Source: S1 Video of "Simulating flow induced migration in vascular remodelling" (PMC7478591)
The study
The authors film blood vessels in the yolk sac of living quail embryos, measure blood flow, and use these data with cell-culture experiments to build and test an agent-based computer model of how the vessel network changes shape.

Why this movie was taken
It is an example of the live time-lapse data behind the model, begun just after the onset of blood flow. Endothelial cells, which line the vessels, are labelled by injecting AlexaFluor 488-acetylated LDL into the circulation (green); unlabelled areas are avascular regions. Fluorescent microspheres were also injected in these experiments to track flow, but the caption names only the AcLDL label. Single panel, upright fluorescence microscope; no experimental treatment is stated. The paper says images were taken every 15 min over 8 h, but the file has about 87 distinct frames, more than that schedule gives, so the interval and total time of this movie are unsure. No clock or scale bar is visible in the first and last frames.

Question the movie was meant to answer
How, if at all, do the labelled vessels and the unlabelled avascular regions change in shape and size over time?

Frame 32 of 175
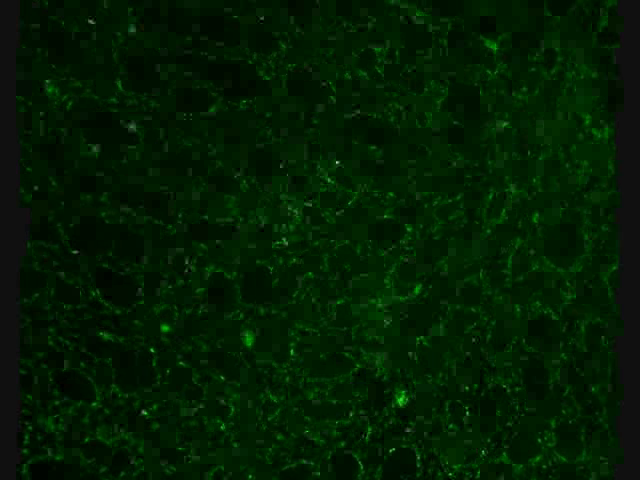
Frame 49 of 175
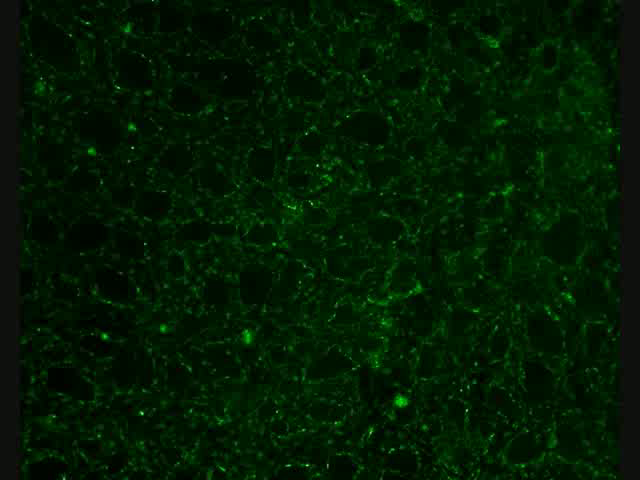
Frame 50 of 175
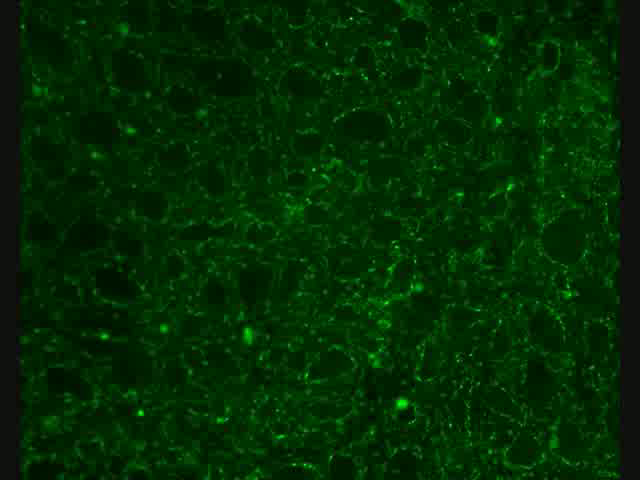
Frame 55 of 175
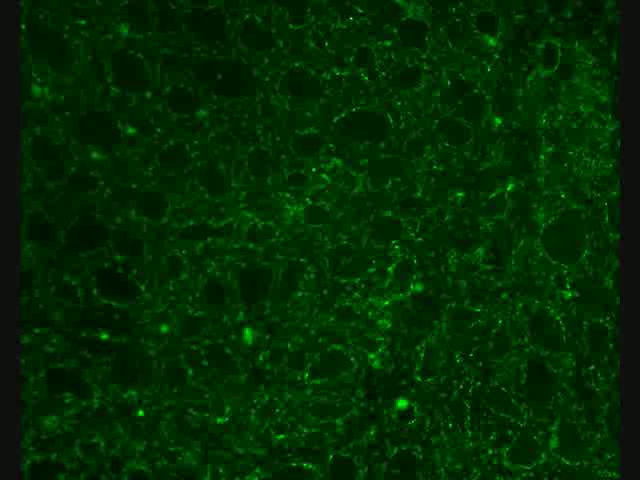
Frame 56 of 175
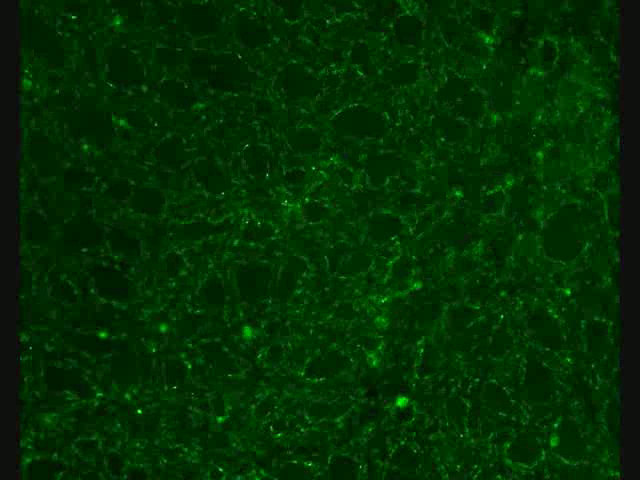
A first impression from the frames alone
The corridor appears at two separate places that later join in the middle. Seen: a small dark gap forms beside the brightest low body at about frames 26-32. A separate dark strip lies beside the upper hazy mass by about 62. The middle stays a thin line until about 92, when it roughly doubles in width and the two dark parts become continuous. Established: capillaries can merge into larger vessels under flow. Inference: the vessel may start as separate fusion sites along one path that then link up, rather than growing from one end. This spatial order is not in the background and would be a useful test for an agent-based migration model. Focus, or a strip of unlabelled tissue, could imitate it.

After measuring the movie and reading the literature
One vessel's middle stretch opens last
In one quail yolk sac, a large vessel becomes visible first along two stretches of its future path, and the stretch between them, where more small tissue islands sit, opens later.

Three tests that would settle the cause could not be run: no flow map, no z-stack, and no second live movie. Everything below concerns one corridor in one embryo.

After blood begins to flow, the honeycomb of capillaries in the yolk sac is remodelled into large vessels. The film shows a dark, branched corridor, probably a large vessel, appearing in a labelled mesh. The first reader said it appears at two places that later join.

The film holds about 30 true time points, each spread over roughly six file frames, which fits the paper's 15 min interval. I followed the corridor back in time and compared its darkness with neighbouring tissue.

The order is seen. The lower stretch gains a quarter of its final contrast by frame 31, the upper by 67, the middle by 109. Across frames 61-103 the lower and upper stretches average 0.56 and 0.46 of their final value, the middle 0.16. The middle is last to half-contrast in 95% of 300 analysis variants, but in only 63% at the lenient threshold. Lines elsewhere show no rise. Against this, the middle was not paler than the ends at the start, a second method had the upper stretch palest at frames 49 and 61, and compression spoils the exact onset near frames 32-49. The joining falls mainly at 109-127, later than the reader said.

"Fusion sites" is not shown. No fusion event was seen at either end, and the upper stretch touches the picture's edge. Before opening, tissue islands covered 1-2% of the lower lane, 5-8% of the upper and 10-12% of the middle, matching the order of opening in 3 of 3 stretches. With three stretches that match arises by chance one time in six. My inference is a single preferred path that opens sooner where unobstructed. A buried vessel coming into focus is not excluded, although sharpness of nearby tissue does not follow the sequence.

The source text and Figs 1, 3, 6, 7 and 9 do not describe or plot this order; its model movie covers a small patch. Coalescence of capillaries with loss of islands is already described in chick CAM, quail and mouse. In the nearest paper, on CAM, maturation is graded from distal to proximal. What is left as new is a late middle in one vessel: a new case of a known process, and a lead to test.

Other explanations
1. Two separate fusion sites that then link, the first reader's reading (about 15%). For: two early dark stretches, late middle. Against: no fusion event was shown at either site, the lower lane was nearly island-free beforehand, and the upper stretch touches the field edge.
2. A front entering from the top edge plus an independent lower site inside the field (about 15%). For: the top bins cross the control level before those below. Against: that sequence is not uniform. The earlier in-field lower site makes opening from one end alone unlikely.
3. Focus or depth: an existing trunk came into view piece by piece (about 15%). For: wide-field, single plane, hazy right side; in the CAM a new vessel sinks below the mesh. Against: flank sharpness does not follow the opening sequence, but sharpness also varies with compression, so this is weak evidence. A z-stack is needed.
4. Label loss or absorption by blood rather than widening (about 5%). For: AcLDL injection, lumen darkens. Against: bright margins form and move apart by eye. Not excluded for the earliest darkening.
5. Compression: blurs the onset at frames 32-49, but the order persists in frames 67-103, so it does not explain it.

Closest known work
Nearest: PMC8669669 (opened), coalescent angiogenesis in chick CAM. Same: a preferential path in a mesh, coalescing capillaries, islands lost, remnant islands within the new vessel. Differs: CAM over up to 33 h, and phases run from distal (early) to proximal (late).
Left as new: only the late middle with two earlier ends, and its match to island cover, in 1 vessel.
PMC7947306 (opened), review from the same laboratory: vessel fusion in AcLDL-labelled quail vitelline vessels with shrinking avascular regions; no order along the axis in the passages read.
PMC2939056 (opened), quail: vitelline arteries form partly by coalescence of smaller segments; no order along the axis in the passages read.
PMC4138559 (opened), mouse yolk sac review: vessel fusion and directed migration enlarge the vitelline artery.
PMC6303259 (opened), chick CAM arterioles: different question.
Not opened: Udan 2013, Drake and Little 1995, Chouinard-Pelletier 2013; one of these may already show such an order.

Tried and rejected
Control-line thresholding by bin: end bins cross at 31-67, most middle bins at 91-127, but onsets flicker in bins 150-200, 200-250 and 250-300, so I used larger stretches. Two-sided flanks and stripe widths of 8, 14 and 20 px gave the same lower, upper, middle order. The wide-band route agrees at frames 67-121 but is not usable early, because it runs through dark islands (upper values already 0.76-0.81 at frames 7-25). Island detection at frames 97 and 109 was rejected as false. Width was not measured.

